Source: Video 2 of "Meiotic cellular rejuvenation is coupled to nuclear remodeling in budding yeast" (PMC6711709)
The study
The authors film budding yeast (Saccharomyces cerevisiae, SK1 background) going through meiosis and gamete formation, and follow nuclear material linked to ageing, comparing aged and young cells. Aged mother cells are collected by biotin labelling and magnetic sorting, then put in sporulation medium.

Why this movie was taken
Aged yeast accumulate extrachromosomal circles of ribosomal DNA (rDNA). This is an aged diploid cell (nine generations old, strain UB17338). One of its two chromosome XII homologs carries tetO sequences in each rDNA repeat, bound by TetR-GFP made from a meiotic promoter, so GFP marks chromosomal rDNA and any circles derived from it. Hta1-mApple (histone H2A) marks chromatin and is used for meiotic staging. In the frames GFP appears green and the histone magenta (colours inferred from the markers). Single panel; other cells may be in view. Widefield, deconvolved, maximum-intensity z-projection, 30°C. Methods give one image per 15 min for live imaging; no clock is printed. Playback 4 movie frames per second; file frames may be repeated. Scale bar 2 µm.

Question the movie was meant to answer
Where is the labelled rDNA relative to the histone-marked chromatin over time, and does its distribution or amount change?

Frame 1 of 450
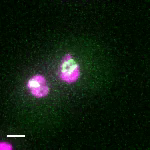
A diploid budding yeast carries about 100–200 rDNA repeats on each chromosome XII, and these organise the nucleolus. As mother cells age, recombination pops out repeats as circles, which are mostly retained by the mother. Meiosis replicates the genome once, pairs and recombines homologs in prophase I, then divides twice within a nuclear envelope that stays largely intact, before four gametes are packaged. The experiment asks whether labelled rDNA, chromosomal or circular, follows the chromatin into those gametes or is left out. Because only one homolog is tagged, TetR-GFP under-reports total rDNA, and it cannot by itself separate circles from the chromosomal array.

Both central nuclei are still single, undivided Hta1-mApple masses 2–3 µm long, so neither has passed meiosis I. TetR-GFP is already bound, so its meiotic promoter is on, which fits premeiotic S phase or prophase I. In one nucleus, the rDNA forms a broad, looping network across one half, with the bulk chromatin packed into the other; this is probably the aged cell, with an enlarged nucleolus and perhaps circles. Its neighbour holds one compact rDNA focus at the nuclear edge, as expected of an ordinary array. A third nucleus, only partly in view, shows no evident TetR-GFP.

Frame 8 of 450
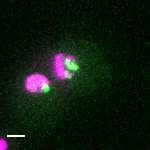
Both nuclei are still undivided but strongly rearranged, which fits prophase I, before the first division. The change appears as a single step, probably one 15-min interval, so the path taken is unseen. In the aged cell, the bulk chromatin is now a band along one side, and the rDNA has gone from an open, looping network to a dense clump on the opposite side. A smaller, fainter rDNA patch lies apart from it, near one end of the band; it could be circles or a stretch of the tagged array, and TetR-GFP cannot say which.

In the neighbour, the compact rDNA focus has switched to the other side of the nucleus and now bulges from the chromatin edge. In budding yeast prophase, actin pulls telomeres through the nuclear envelope, moving chromosomes and deforming the nucleus (PMC8656277); that probably contributes here. Turning also changes overlap in projection, so the clearer rDNA–chromatin separation need not mean expulsion. The aged cell's rDNA covers about the same total area as before, so it has probably been reshaped rather than lost.

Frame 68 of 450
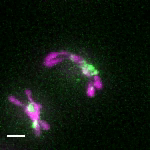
Both cells have completed meiosis I and entered meiosis II. Meiosis I was fast: each went from one Hta1-mApple mass to two within one imaging interval. In the neighbour, both products received a similar rDNA focus. As only one homolog is tagged, this probably reflects a crossover between the centromere and the rDNA. The aged cell's rDNA had already parted into a large cap and a small patch one image earlier. The two nuclei then received it about as unequally, roughly six to one by area; the excess could be circles or nucleolar rDNA that travelled as one body.

In both cells the two masses next came back together, probably as spindle tension relaxed inside a still-closed nuclear envelope; nucleoli can regroup in this way in other work (PMC10621906). The aged cell's rDNA broke into clumps partly separated from the bulk chromatin. Now, in probable anaphase II, paired chromatin lobes lie at both ends of one arc, as if two spindles ran side by side, while most rDNA sits between them with weak histone signal. One lobe carries a faint rDNA patch, possibly a chromosomal array. The neighbour extends four chromatin arms, but its rDNA foci are still near the central mass. Chromosomal rDNA normally separates late, so exclusion is not yet proven in either cell.

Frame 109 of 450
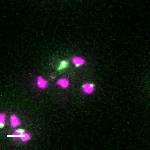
The aged cell has finished meiosis II and left most of its labelled rDNA outside its four chromatin masses. As the chromatin lobes rounded up over one or two intervals, the large rDNA clump and a fainter wisp stayed behind; the clump then condensed into a separate body with some histone, so it is probably chromatinised. The four nuclei first lined up clear of the body, then spread around it without taking it in. Exclusion, open at the last note, is now supported. In other work a nuclear compartment holding old pores is left outside the gametes (PMC7529410, PMC9754704); the body probably lies there, but no membrane is marked.

Two of the four nuclei keep small rDNA foci, the number expected for one tagged homolog. The foci first appeared on two nuclei at the same end of the stretched chromatin. Sister nuclei should part toward opposite ends, so each focus probably came from a different meiosis I product. They are probably chromosomal arrays, and the excluded rDNA is probably circles, perhaps with associated nucleolar material.

The neighbour's central chromatin stretched into a bridge that thinned and cleared. It joined a labelled nucleus to an unlabelled one, as expected of sisters after the proposed crossover; no separate rDNA body formed. The aged cell's excluded body has become smaller, from about 2 to 1.5 µm², but compaction could explain this without DNA loss.

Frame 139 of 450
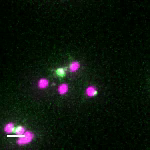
The aged cell is packaging its four nuclei into gametes, while the excluded rDNA persists outside them. Over about four imaging intervals, roughly an hour, the irregular Hta1-mApple masses became smooth spheres just over 1 µm across. This fits spindle disassembly and chromatin compaction as prospore membranes close, though no membrane is marked.

The excluded body stayed between the nuclei and changed from an elongated clump to a rounder one, still carrying histone. None of the four nuclei took it back, which strengthens the case for stable exclusion rather than late segregation. Faint rDNA strands beside it came and went, and a weak patch of rDNA and histone lingers nearby, so the discarded material is probably not all in one piece. It has not yet been destroyed; in other work, such material is degraded when the mother's vacuole lyses.

One gamete nucleus clearly keeps its rDNA focus. The other labelled nucleus's focus comes and goes, probably because the nucleus turns. The neighbour's nuclei have crowded together, with both foci still nucleus-associated.

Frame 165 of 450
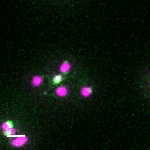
The aged cell's four gamete nuclei have stayed round and separate, while the excluded rDNA remains outside them and has become more compact. Over about four imaging intervals, roughly an hour, the excluded body shrank from an irregular clump to a tight spot, and its histone and TetR-GFP now overlap more closely. Continued condensation would explain this, although some rDNA may have been lost. The retained focus in one gamete also looks fainter at the end, so dimming is not specific to excluded material; nuclear rotation, focus or bleaching could contribute.

A thin rDNA strand briefly spanned the gap between the body and the nearest gamete nucleus, then was no longer visible. It did not lead to uptake of the body. That nucleus shows a small focus first facing the body and later on its far side, which supports the earlier rotation idea, though loose rDNA nearby could mimic it. The persisting histone suggests the mother's vacuole has not yet lysed. In the neighbour, the rDNA still sits on its nuclei.

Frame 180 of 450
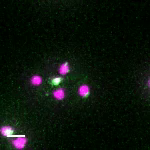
The aged cell is holding its arrangement, with four round gamete nuclei and the discarded rDNA between them, so exclusion looks stable over about two more imaging intervals, roughly half an hour. The excluded body has stopped shrinking: it holds at about 1.5 by 1 µm, with no clear change in its TetR-GFP or histone total, and its TetR-GFP extends a little past the histone-rich core. That argues against steady loss of DNA, and the persisting histone gives no sign yet of vacuolar lysis. The faint rDNA speck nearby also persists, still outside any nucleus.

Both retained foci are now clear on their nuclei. One moves along the nuclear rim and brightens again, so its earlier dimming was probably orientation or focus rather than loss. The other appears as spots and then a short streak on the side away from the excluded body, which favours a nuclear array over loose rDNA drifting past.

In the neighbour, the two rDNA-bearing nuclei now overlap in a single step, probably because the gametes shifted and now stack in projection, not because nuclei fused.

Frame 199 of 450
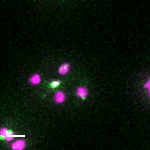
The aged cell still keeps its discarded rDNA out of all four gamete nuclei, about two more imaging intervals, roughly half an hour, after the last note. The excluded body is unchanged in size, with a histone-rich core and TetR-GFP extending past one edge, so DNA and histone are probably still together and vacuolar lysis still has no visible sign. The small rDNA speck nearby has faded to near background, which could be loss, dispersal or a focus change.

The retained rDNA keeps moving within its nuclei. In one, it goes from a streak at the tip to patches spread across the chromatin. Rotation of a rim-bound array to face the objective would explain this, as could loosening of the array as the gamete rebuilds a nucleolus. In the other, it remains a small bulge at the rim, facing away from the excluded body.

In the neighbour, the overlapping rDNA signals resolve into separate foci in one step, supporting stacked nuclei rather than fusion.

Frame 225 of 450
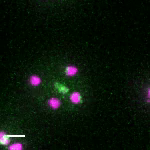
The aged cell has probably begun to destroy its discarded nuclear material. For about two imaging intervals the excluded body kept its histone-rich core. Then, within a single interval, it moved about 1.2 µm and its peak Hta1-mApple fell by over a third, while its total TetR-GFP held. By the next interval its total histone was down to about 60% of the earlier level, and the rDNA signal had spread into a ragged patch as the haze across the mother's interior brightened. All four gamete nuclei stay histone-bright, so bleaching or defocus cannot explain the loss.

Timing and selectivity fit lysis of the mother's vacuole: in other work, its released proteases and nucleases digest whatever lies outside the gametes, which are shielded by their membranes and developing walls. No vacuole is marked, so lysis is inferred. GFP resists vacuolar proteases well, so the residual TetR-GFP may no longer report intact rDNA, and the brighter haze is probably TetR-GFP coming free. The gametes barely move in this step, so whatever held the body in place has probably given way.

Both retained rDNA foci persist on their nuclei, changing position at the rim. The small speck noted as faded briefly reappeared, so that fading was probably focus; it is now not visible.

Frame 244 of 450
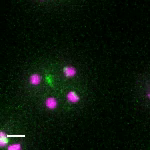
The aged cell's discarded rDNA is coming apart in the mother's interior, outside the gametes, and is losing its remaining histone. Over about two imaging intervals, the remnant first stretched into a ragged strand nearly 3 µm long. By the next interval only a smaller patch, about 1.5 µm long, remained, now beside a gamete nucleus without an rDNA focus. Whether the clump drifted there or its original end was lost is unclear. Its Hta1-mApple fell from over half to about 5% of the original level, while more than half of its TetR-GFP remained, so histone loss runs ahead of TetR-GFP loss.

Stretching and wandering suggest the compartment that held this material has failed, as expected if the vacuole has lysed and opened the mother's interior. Free GFP would disperse within seconds, so the surviving patch is probably still held on DNA fragments, in an aggregate, or in a membrane remnant.

All four gamete nuclei remain compact. Both retained foci persist; one changes from a bright spot to a band along the nuclear rim, consistent with rotation of a protected array.

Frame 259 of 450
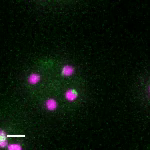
The aged cell has almost finished clearing its discarded rDNA. In one imaging interval the remnant moved about 2 µm to the mother's periphery, between two gamete nuclei, and loosened from a streak into a cloud nearly 2 µm across. By the next interval only a trace of TetR-GFP remained there. Spreading before fading suggests the DNA or aggregate holding the GFP together was being broken down; a faint haze among the gametes may include released TetR-GFP. The cloud drifting out of focus could add to the dimming, but all four nuclei stay visible and no new clump appears elsewhere.

The gametes are spared: their histone masses remain compact, and both retained rDNA foci persist. Each had resolved into separate spots along the nuclear rim, then gathered into a single patch, bright in one nucleus and faint in the other. An array bending or rotating at the rim would explain this. The contrast supports selective destruction outside the gametes, probably after vacuolar lysis, with chromosomal rDNA protected inside.

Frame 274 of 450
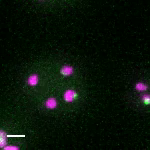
The aged cell has finished clearing its discarded rDNA, as far as TetR-GFP can show. Over about two imaging intervals, roughly half an hour, the last trace at the mother's periphery faded to a diffuse smear and then could no longer be told apart from the weak haze across the mother's interior. No clump reappears elsewhere, which makes drift out of focus less likely as the cause of the earlier dimming. The haze is probably released TetR-GFP, with some autofluorescence, so the loss of structure is better evidence of breakdown than total GFP would be.

Inside the gametes, the chromosomal rDNA survives. All four nuclei remain compact and histone-bright, and the same two carry rDNA. One focus moves from a spot to a fainter band along its rim; the other goes from patches over the chromatin to a bulge at the edge, consistent with continued rotation.

Another cell's two nuclei, one with a bright focus, shift into view in one step, so their history is unknown.

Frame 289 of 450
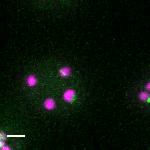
The aged cell has settled into its post-clearance state: over about two imaging intervals, roughly half an hour, no discarded rDNA clump returns, and only a weak, structureless TetR-GFP haze remains around the gametes. That supports breakdown over a temporary loss of focus.

The four gamete nuclei stay round and histone-bright, and the same two carry rDNA. One array tightened from an edge patch into a small spot jutting from the rim, then appeared as pale patches over the chromatin; the other went from a bulge to a streak along the rim, then to a fainter smear. These reversible changes fit nuclear turning or flexing of a rim-bound array, so the final faintness is not good evidence of rDNA loss. Continued shape changes suggest the chromatin is still mobile inside the gametes.

In the cell that recently came into view, the bright rDNA focus now lies beside one nucleus rather than over it. It could belong to that nucleus or to another out of view, so exclusion cannot be judged there.

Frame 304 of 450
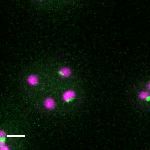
The aged cell's gametes hold steady, with their inherited rDNA intact and still mobile. Over about two imaging intervals, roughly half an hour, the array that had faded to a smear became a bright bar over the chromatin, then a crescent along the opposite rim. In the other labelled gamete, pale patches gave way to a small bump and then a streak jutting from the edge. This recovery confirms that the earlier dimming was not rDNA loss. Nuclear turning remains the simplest explanation; the crescent also resembles a yeast nucleolus at the nuclear edge, so the gametes may be re-forming nucleoli, but no nucleolar protein is marked.

The other two nuclei remain unlabelled, and no rDNA clump returns in the weak haze around them, so clearance looks lasting.

In the cell that recently came into view, the bright focus swings around the same nucleus and back while staying against it. That favours rDNA attached to that nucleus over discarded material, though its history is still unseen.

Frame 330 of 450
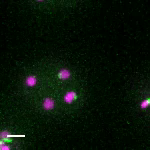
The aged cell's gametes keep their inherited rDNA and show no further clearance over about four imaging intervals, roughly an hour. All four nuclei stay compact and histone-bright, and no rDNA clump returns in the weak haze between them. In one, the rDNA crescent resolved into a bright spot with a fainter patch, became mainly a spot on the outer rim, shifted to the adjacent rim and then returned. In the other labelled gamete, the streak became a small cap on the same side, so this array moved less. The two gamete nuclei therefore probably turn or flex their arrays independently, rather than the whole cell rolling. A faint fleck beside one unlabelled nucleus appears only at the end and is no brighter than the haze, so it does not show rDNA gain.

In the cell that recently came into view, the focus swung around its nucleus and stayed against it even after the second nucleus left view, strengthening the case for attachment. In the neighbour, the rDNA lengthened into a streak beside the nuclei, with another patch nearby, consistent with two stacked, labelled nuclei.

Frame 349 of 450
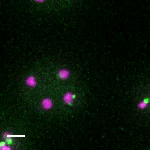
The aged cell's gametes hold their inherited rDNA, and the arrays keep changing shape over about two more imaging intervals, roughly half an hour. In one gamete, the rim patch became a bright bar over the chromatin, then a compact spot jutting from the outer edge with a fainter speck about 1 µm away along the same rim. A haploid gamete should carry one tagged array, so these are probably two parts of it, joined by a stretch too extended to see. A small inherited circle could look the same. In the other labelled gamete, the cap slid along the rim, then became a pale patch over the chromatin, probably turned toward the objective.

The fleck beside one unlabelled nucleus has gone, confirming that it was not rDNA gain. No clump returns in the haze.

In the neighbour, the streak resolved into two rounded foci, supporting two labelled nuclei. In the cell at the edge of view, the focus rounded up but still touches its nucleus.

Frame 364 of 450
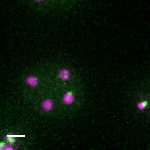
The aged cell's gametes still hold their inherited rDNA, and the second speck seen last time now looks like part of one array. Over about two imaging intervals, roughly half an hour, the bright spot and its separate speck gave way to a single cap on the rim facing the other labelled nucleus, partly over the chromatin, which then tightened into a small spot. One extended array folding together explains this better than an independent circle, although a circle hidden by overlap remains possible.

In the other labelled gamete, rDNA formed a crescent along one rim, then only pale patches over the chromatin. This array has recovered from similar faintness before, so loss is not implied. A weak fleck touched one unlabelled nucleus and became indistinct by the next interval; it is too faint and brief to show rDNA uptake. No discarded clump returns in the haze.

In the cell at the edge of view, the focus now overlaps its nucleus, further favouring attachment.

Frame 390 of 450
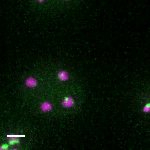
The aged cell's gametes still hold their inherited rDNA, with no net gain or loss over about four imaging intervals, roughly an hour. In one, the array moved from the rim nearest the other labelled nucleus to the outer edge, passed over the chromatin as a paler patch, then reached the opposite side of the rim as a bright spot with a fainter patch beside it. Passing across the face of the nucleus fits a rim-bound array carried round by rotation, of the nucleus or of the whole gamete.

In the other labelled gamete, rDNA remained mostly pale over the chromatin, with a small speck briefly at one edge and a clearer rim patch later. This array is still present, though its brightness is a poor measure of its DNA content. The two unlabelled nuclei acquire no lasting focus, and no discarded clump returns.

In the cell leaving view, the focus swings from the side to cap its nucleus without detaching, as expected of nuclear rDNA. The neighbour keeps two rDNA foci, one now flattened.

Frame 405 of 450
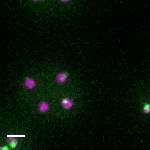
The aged cell's gametes still hold their inherited rDNA, and one array extends and compacts over about two imaging intervals, roughly half an hour. Its bright spot and fainter patch became one continuous bar, a little under 1 µm long, across the edge of the chromatin, then a compact patch on the side nearer the unlabelled nuclei. The continuous bar supports the view that the separate specks seen earlier were parts of a single array. Rotation could make an elongated array look short when seen end-on, so true condensation is not shown.

In the other labelled gamete, pale rDNA crossed from one side of the chromatin to the other, and a faint speck then protruded at the far rim, as expected if this nucleus also turns. A weak fleck touches one unlabelled nucleus, but similar ones have vanished before, so it is not evidence of uptake. No discarded clump returns in the haze.

The neighbour's flattened focus rounded up again, so its flattening was reversible.

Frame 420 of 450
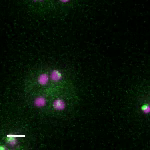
The aged cell's four gametes rearrange in one late step, and both inherited rDNA arrays come through it intact. Within a single interval every gamete nucleus moves 0.7–1.5 µm, and one labelled nucleus and the unlabelled one nearest it go from about 3.5 µm to 1.5 µm apart, while the other pair closes less. Nuclei that close would be hard to fit side by side in walled spores, so the gametes probably rolled or tilted inside the ascus and now partly stack in projection.

The haze between them brightens in the same step but stays diffuse. Its total is nearly unchanged while its outline shrinks by about a tenth, so a thicker light path, or mother contents squeezed between the spores, explains the change better than returning rDNA.

In one gamete, the array moved to the outer rim as a bright spot, then became a pale patch over the chromatin. In the other labelled gamete, a weak rim streak brightened into a spot. The opposite changes in brightness again favour orientation over rDNA gain or loss. The fleck on the unlabelled nucleus vanished, so it was not uptake.

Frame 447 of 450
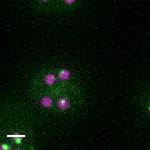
The aged cell ends the movie with four compact, histone-bright gamete nuclei, two of them still carrying tagged rDNA and none of the discarded body left. Over about three imaging intervals, roughly 45 minutes, the gametes kept their new, closer arrangement, so the late shift was lasting. The haze between them stayed diffuse, with no clump returning.

Both inherited arrays remain mobile. In one gamete, rDNA opened from a rim spot into a bar across a flattened-looking nucleus, then returned to the opposite rim as a cap. In the other labelled gamete, a pale patch became bright, broken streaks, faded at one edge, then became a compact spot over the chromatin. Turning, with some flexing of the array, explains this better than changing rDNA content.

The other two nuclei gain no clear focus; they presumably carry the untagged homolog's rDNA. Overall, the tagged rDNA left outside was lost after its histone, while rDNA packaged in gametes survived. That fits selective removal of circles, though TetR-GFP cannot prove the lost material was circular.

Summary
In budding yeast, meiosis packages chromatin into four gametes inside the mother cell, and material left outside can be destroyed when the mother's vacuole lyses. Times assume 15 min per image; the movie holds 60 images (about 15 h). At the start, the aged cell had one nucleus with an open rDNA network. By about 1.25 h it had completed meiosis I, splitting its rDNA unequally. By about 2.75 h meiosis II had left most labelled rDNA outside four chromatin masses, in a separate body that also carried histone. This body compacted and persisted among the gamete nuclei until about 7 h. Its histone then fell stepwise, to about 60% by 7.5 h and about 5% by 8 h. TetR-GFP held at first, then spread, fragmented and faded into haze by about 9 h, fitting vacuolar lysis, though no vacuole was marked. Two gamete nuclei kept rDNA foci to the end, probably the chromosomal arrays. A neighbour with a compact rDNA focus formed no separate body.

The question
The movie answers this partly. The distribution clearly changes: labelled rDNA lies within the nucleus at frame 1, mostly between dividing chromatin lobes at frame 68, and in a body separate from all four nuclei at frames 109–165. At frame 225 the body is losing histone, and by frame 244 almost none is left; at frame 259 only a trace of TetR-GFP remains, and by frame 274 no clump is visible. Two nuclei retain foci through frames 349 and 447. The amount of structured, excluded signal falls, but TetR-GFP brightness is not a DNA measurement: only one homolog is tagged, projection and rotation alter brightness, and GFP can outlast DNA. Whether the lost rDNA was circular is not shown.

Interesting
1. *Histone loss runs ahead of TetR-GFP loss on the excluded body (frames 218–244).* Over about an hour the body lost some 95% of its histone but kept more than half of its TetR-GFP. Proteases may strip histones before the DNA is fully degraded, or GFP may simply survive longer. The order is clear; the cause is uncertain. Test with a vacuole marker, a DNA dye, swapped fluorophores, faster imaging and vacuolar protease mutants.

2. *The excess rDNA goes largely to one pole at meiosis I, then is excluded at meiosis II (frames 38–109).* Exclusion may depend on something specific to meiosis II, such as nuclear remodelling around forming gametes. I am fairly sure of the sequence in this one cell. Test with nuclear-envelope, nucleolar and prospore-membrane markers in many aged cells, with circle-specific DNA assays.

3. *Retained arrays keep moving and changing shape for hours (frames 259–447).* Gamete nuclei may turn, or arrays may flex as nucleoli re-form. Movement is clear; its mechanism is a guess. Test with spindle-pole and nucleolar markers, rapid 3D imaging, and actin or microtubule inhibitors.

